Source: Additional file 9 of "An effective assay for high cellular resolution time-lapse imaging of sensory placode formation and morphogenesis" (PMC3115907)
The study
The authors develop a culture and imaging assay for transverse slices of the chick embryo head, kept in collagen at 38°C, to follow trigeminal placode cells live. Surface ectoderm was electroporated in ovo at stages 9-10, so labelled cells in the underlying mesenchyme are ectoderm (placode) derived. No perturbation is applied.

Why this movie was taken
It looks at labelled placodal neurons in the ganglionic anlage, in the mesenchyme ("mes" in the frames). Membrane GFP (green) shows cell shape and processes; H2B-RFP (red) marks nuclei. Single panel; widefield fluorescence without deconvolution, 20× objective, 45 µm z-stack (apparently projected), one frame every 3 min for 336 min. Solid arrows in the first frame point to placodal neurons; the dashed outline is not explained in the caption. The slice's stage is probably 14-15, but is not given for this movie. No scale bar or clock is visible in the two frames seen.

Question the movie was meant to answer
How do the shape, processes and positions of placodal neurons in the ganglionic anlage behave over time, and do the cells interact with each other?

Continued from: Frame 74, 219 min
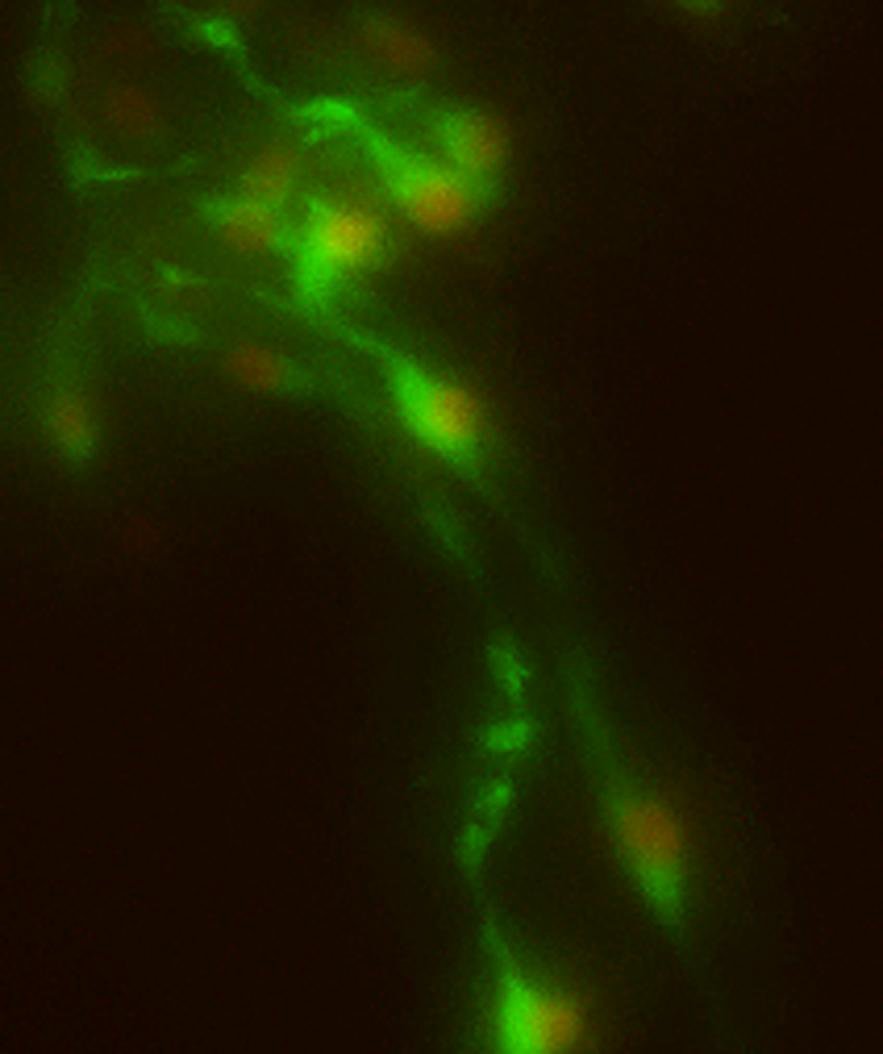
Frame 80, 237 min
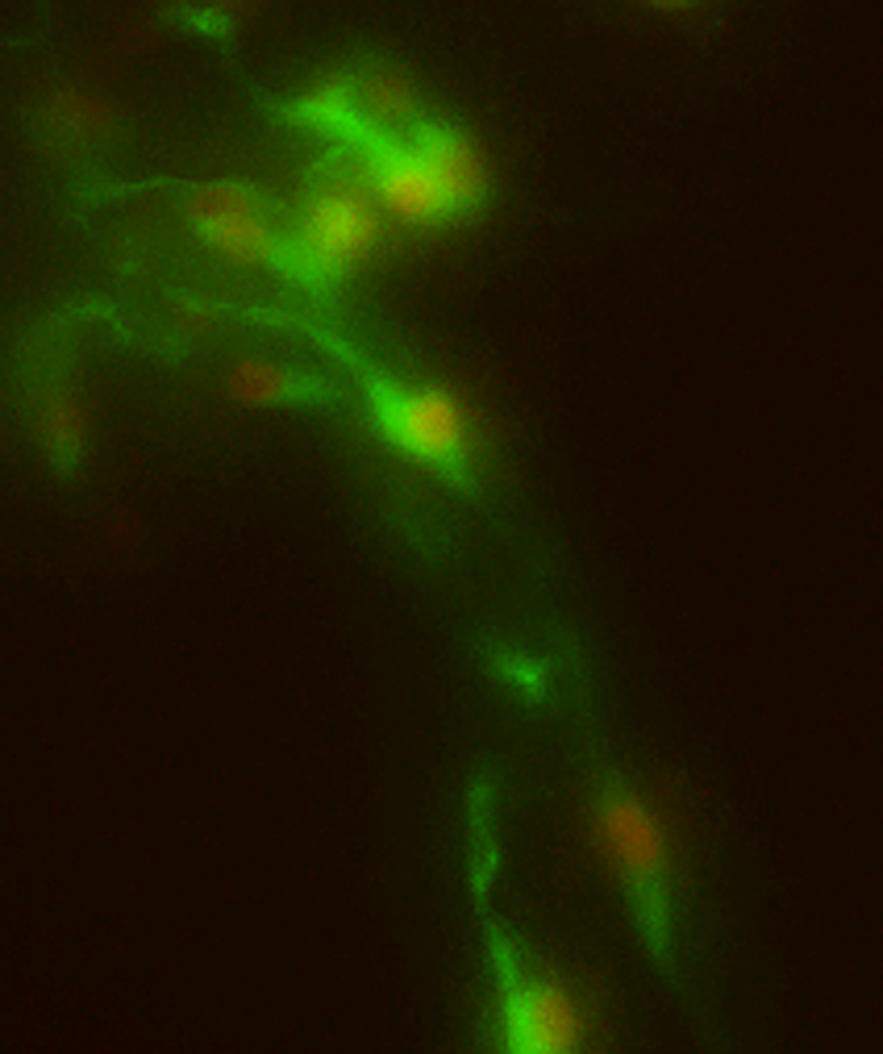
The neurons are compacting in the upper group while the long chain to the lower neuron fails again. Above, one nucleus moves towards a closely apposed pair, and that pair draws together more than the slight shared drift explains; their membranes now merge in projection. This strengthens the case for local clustering, perhaps through adhesion and traction, though depth overlap remains possible. A thin, curved process appears between this group and the bright neuron's soma from 222 min, and another long process reaches two adjacent nuclei by about 228 min. The bright neuron's nucleus dims and blurs from 228 min, so it is probably sinking out of focus.

The beaded strand thins to a fine bridge by 231 min and has parted by 234-237 min, leaving a compact clump and a straightening process on the lower neuron. The reconnection at 210 min was therefore temporary, probably a weak contact.

The spindle-shaped cell's process now passes beneath the bright neuron to a forked end of its own, so its apparent contact at the bright neuron's base at 219 min may have been crossing rather than attachment. The outlying neuron's outer end lengthens with little nuclear advance.

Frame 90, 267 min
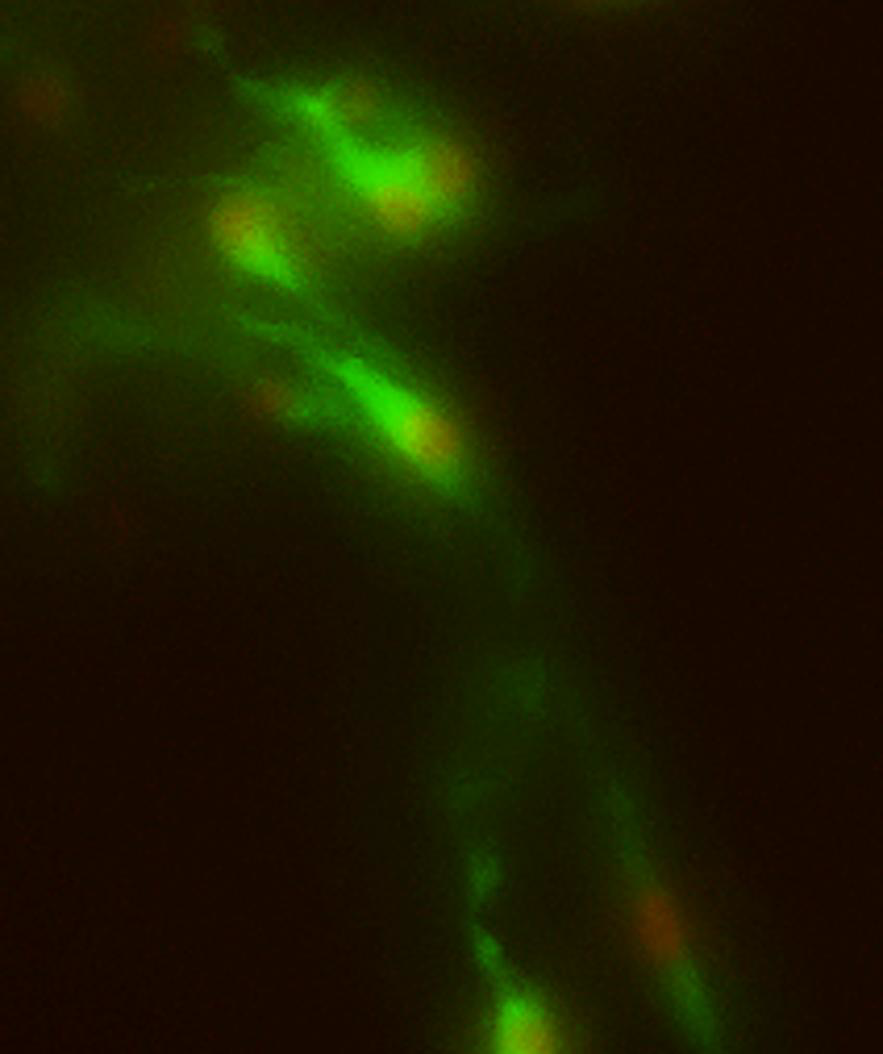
The outlying neuron is now clearly migrating, away from the cluster. Its nucleus advances nearly two nuclear diameters, several times further than the slight movement of the other nuclei, in two steps at about 237-246 and 255-264 min with a near-pause between. A faint rear process lengthens behind it and the leading side stays spindle-shaped. This fits nuclear translocation into a leading process, with the earlier lengthening of its outer end probably preparatory.

The spindle-shaped cell instead reshapes in place. Its proximal process thickens into a wedge from 243 min while its distal end shortens and dims, so cytoplasm is probably shifting toward the base; its nucleus stays at the rear.

Above it, the bright neuron's nucleus and membrane fade together into a diffuse glow by 258 min, probably leaving focus, and its neighbour stands out as a compact teardrop. Compaction there is therefore less certain.

A fine bridge spans the gap between the lower neuron's process and the isolated clump at 243 min and is gone by 246 min. The clump elongates, then fades and blurs by 255 min to a faint patch at the same site, and the lower neuron's process becomes beaded, dimming at its tip by 267 min. Retraction or defocus could explain these losses.

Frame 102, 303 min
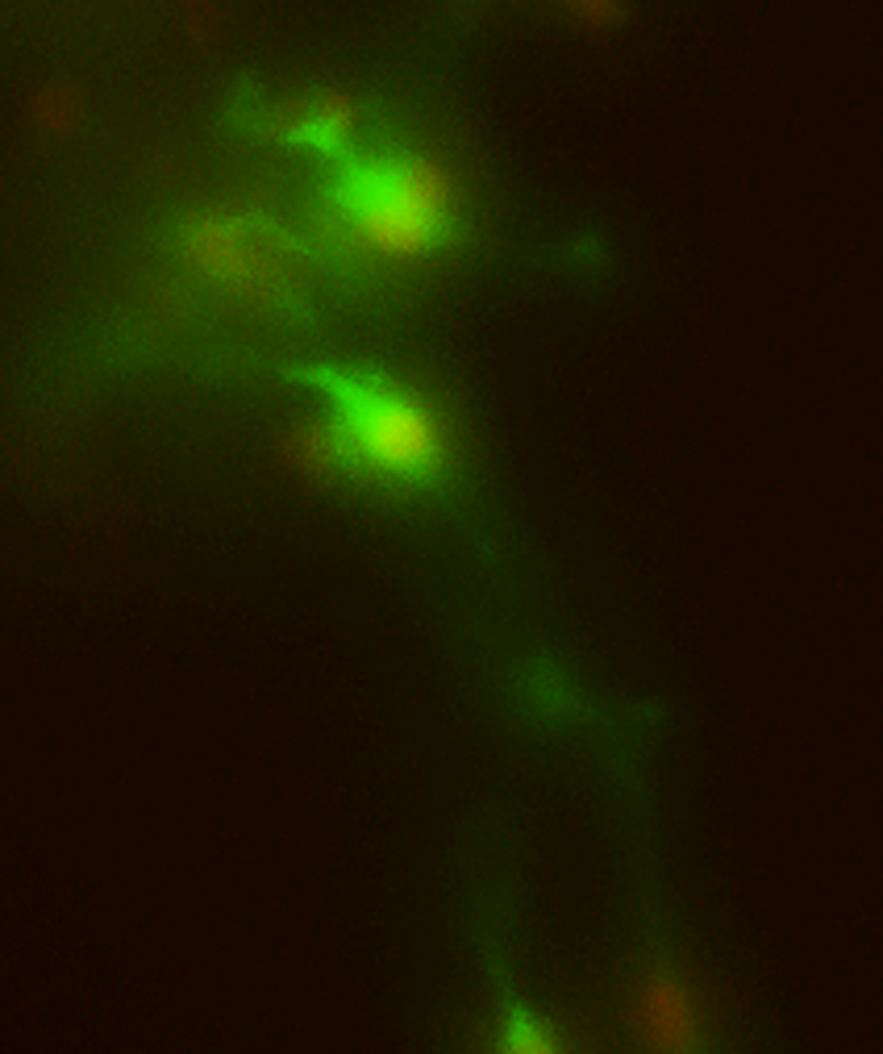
The outlying neuron migrates away in steps while staying linked toward the cluster by a stretched rear process. Its nucleus moves little between 264 and 270 min, advances by more than one nuclear diameter from about 273 to 285 min, then almost stops; the lower neuron's soma, cut by the field edge, moves far less. This fits intermittent nuclear translocation, probably driven by actomyosin and microtubule-based forces. Behind it, the trailing process curves to a node that becomes clearer from 285 min, close to where the isolated clump had faded, and has a forked or triangular corner by 297 min. It may be an adhesion site, a pool of membrane or the clump itself returning to focus.

The spindle-shaped cell becomes compact: its process shortens, its soma broadens and, by 303 min, its nucleus has advanced modestly toward the process base. A dim neighbouring nucleus closes on it from about three to under two nuclear diameters, the clearest approach of two cell bodies in this interval, which renews the case for local clustering.

The teardrop cell sends a strand toward the spindle-shaped cell's tip around 291 min, but its nucleus and membrane then fade together, suggesting loss of focus. Beyond the apposed pair, a small growth cone-like ending emerges from about 285 min. The lower neuron's beaded process is reduced to a short taper, through retraction or defocus.

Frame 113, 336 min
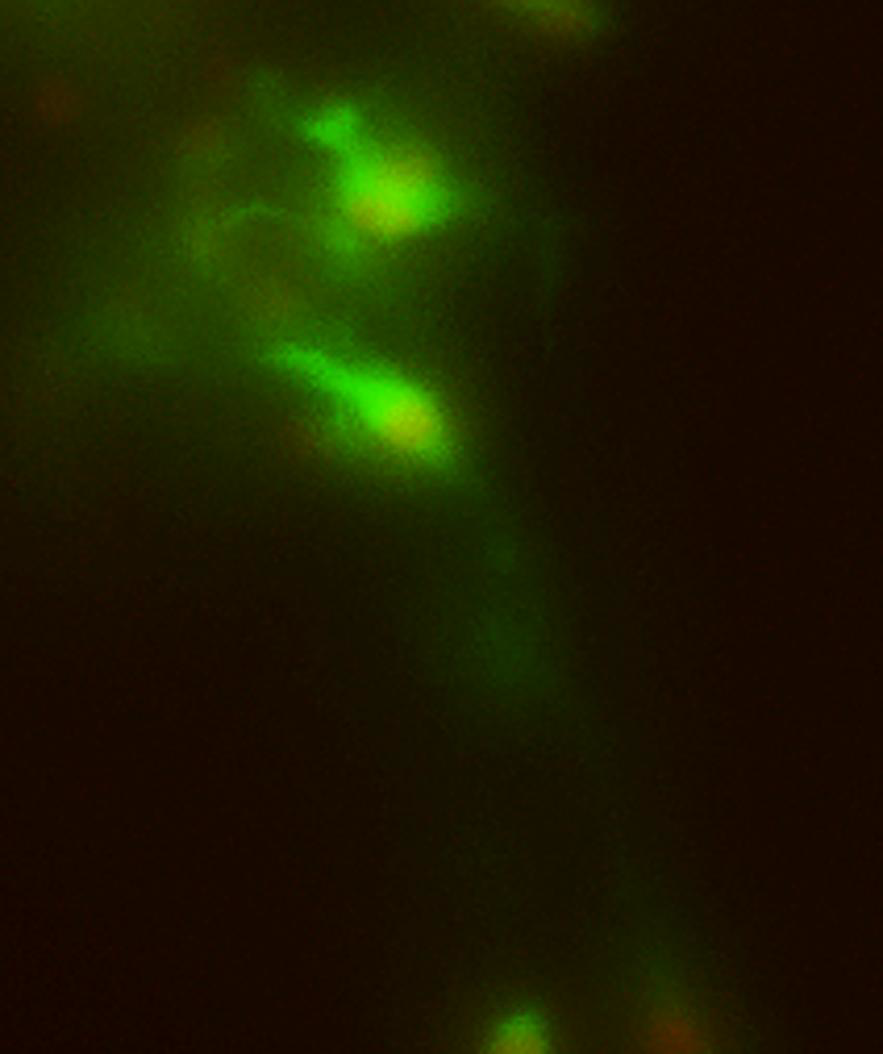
The neurons end the movie still remodelling, not settled into a compact ganglion. The spindle-shaped cell extends again: from about 315 min its process lengthens and thickens toward the upper group while its nucleus hardly moves and so sits at the rear. The dim nucleus that joined it stays close. Another dim nucleus becomes distinct near its tip by 324 min, and a thin arching process links the neighbouring cell toward the apposed pair. Contact is plausible, but depth overlap could mimic both. The pair stays together, its stub thickening while the growth cone-like ending beyond it fades.

The outlying neuron barely moves until 318 min, then steps about one nuclear diameter farther away by 330 min, against slight drift of the others, and reaches the field edge. Its rear process loses its forked corner and thins as the node shifts back toward the cluster and blurs, consistent with rear release and retraction, or defocus. The lower neuron's taper vanishes, leaving a rounded visible end at the field edge.

Overall, these neurons touch repeatedly and part, with local association and individual migration proceeding side by side.

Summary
Placode-derived neurons reached the mesenchyme before filming. They assemble among unlabelled cells, probably neural crest, by extending, testing and withdrawing processes while most somata shift slowly. From 0 to 171 min the bright neuron and the lower neuron were linked, at least in projection, by a thin chain with a growth cone-like ending that fanned, probed and shrank. The chain parted by 183 min, a beaded strand bridged it by 210 min, and it failed again by 234-237 min, apart from a fine bridge seen only at 243 min. Meanwhile upper neurons drew closer: a neighbour approached the bright neuron at about 147-174 min and another at 189-219 min, a tight pair persisted to 336 min, and a dim nucleus closed on the spindle-shaped cell between about 255 and 303 min. The bright neuron itself faded between 228 and 258 min, probably leaving focus. The outlying neuron crept about three nuclear diameters toward the cluster until roughly 150 min, turned, and then migrated away in steps (about 237-246, 255-264, 273-285 and 318-330 min).

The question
Largely yes for behaviour, not for adhesion. Placodal neurons change shape and rebuild processes within minutes, and process tips repeatedly approach, overlap and part (0, 102, 171 and 237 min frames). Positions are less fluid: most nuclei shift by about a nuclear diameter, the upper cells crowd together (171, 237 and 303 min), and one neuron travels in and then out (27 to 336 min). The neurons therefore appear to interact dynamically, combining transient links with some lasting association. The movie does not prove adhesion or signalling, because the blurred projection merges depths, neurons leave focus, and crest cells are unseen. It does not show a finished ganglion, and late retractions are hard to separate from defocus.

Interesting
1. The outlying neuron reverses. It approached the bright neuron while the bright and lower neurons kept nearly the same spacing, so slice deformation does not explain it; movement in depth is not recorded. From about 102 min its membrane-rich pole already faced away from the cluster, the direction it later took. This could mean sampling before choosing a direction, loss of attraction, or release of a tether. Three-dimensional tracking, with guidance receptors blocked or its rear strand cut, would test it.

2. The chain fails and re-forms in the same region, suggesting weak adhesion or a guiding track of unlabelled crest. Breakage is likely and its cause unknown. In other chick work, N-cadherin knockdown disperses placodal neurons, and Slit1-Robo2 signalling is linked to N-cadherin levels (PMC9475207). Label crest separately, perturb either, and measure link lifetime.

3. A membrane clump is isolated by 237 min and fades by 255 min to a faint patch; a node on the outlying neuron's trailing process brightens near the same site from 285 min. It could be a shed fragment, a defocused ending, or a spot where several processes meet. I am unsure. Confocal imaging of sparsely labelled, differently coloured neurons, with a cytoplasmic marker and photobleaching, would test continuity.

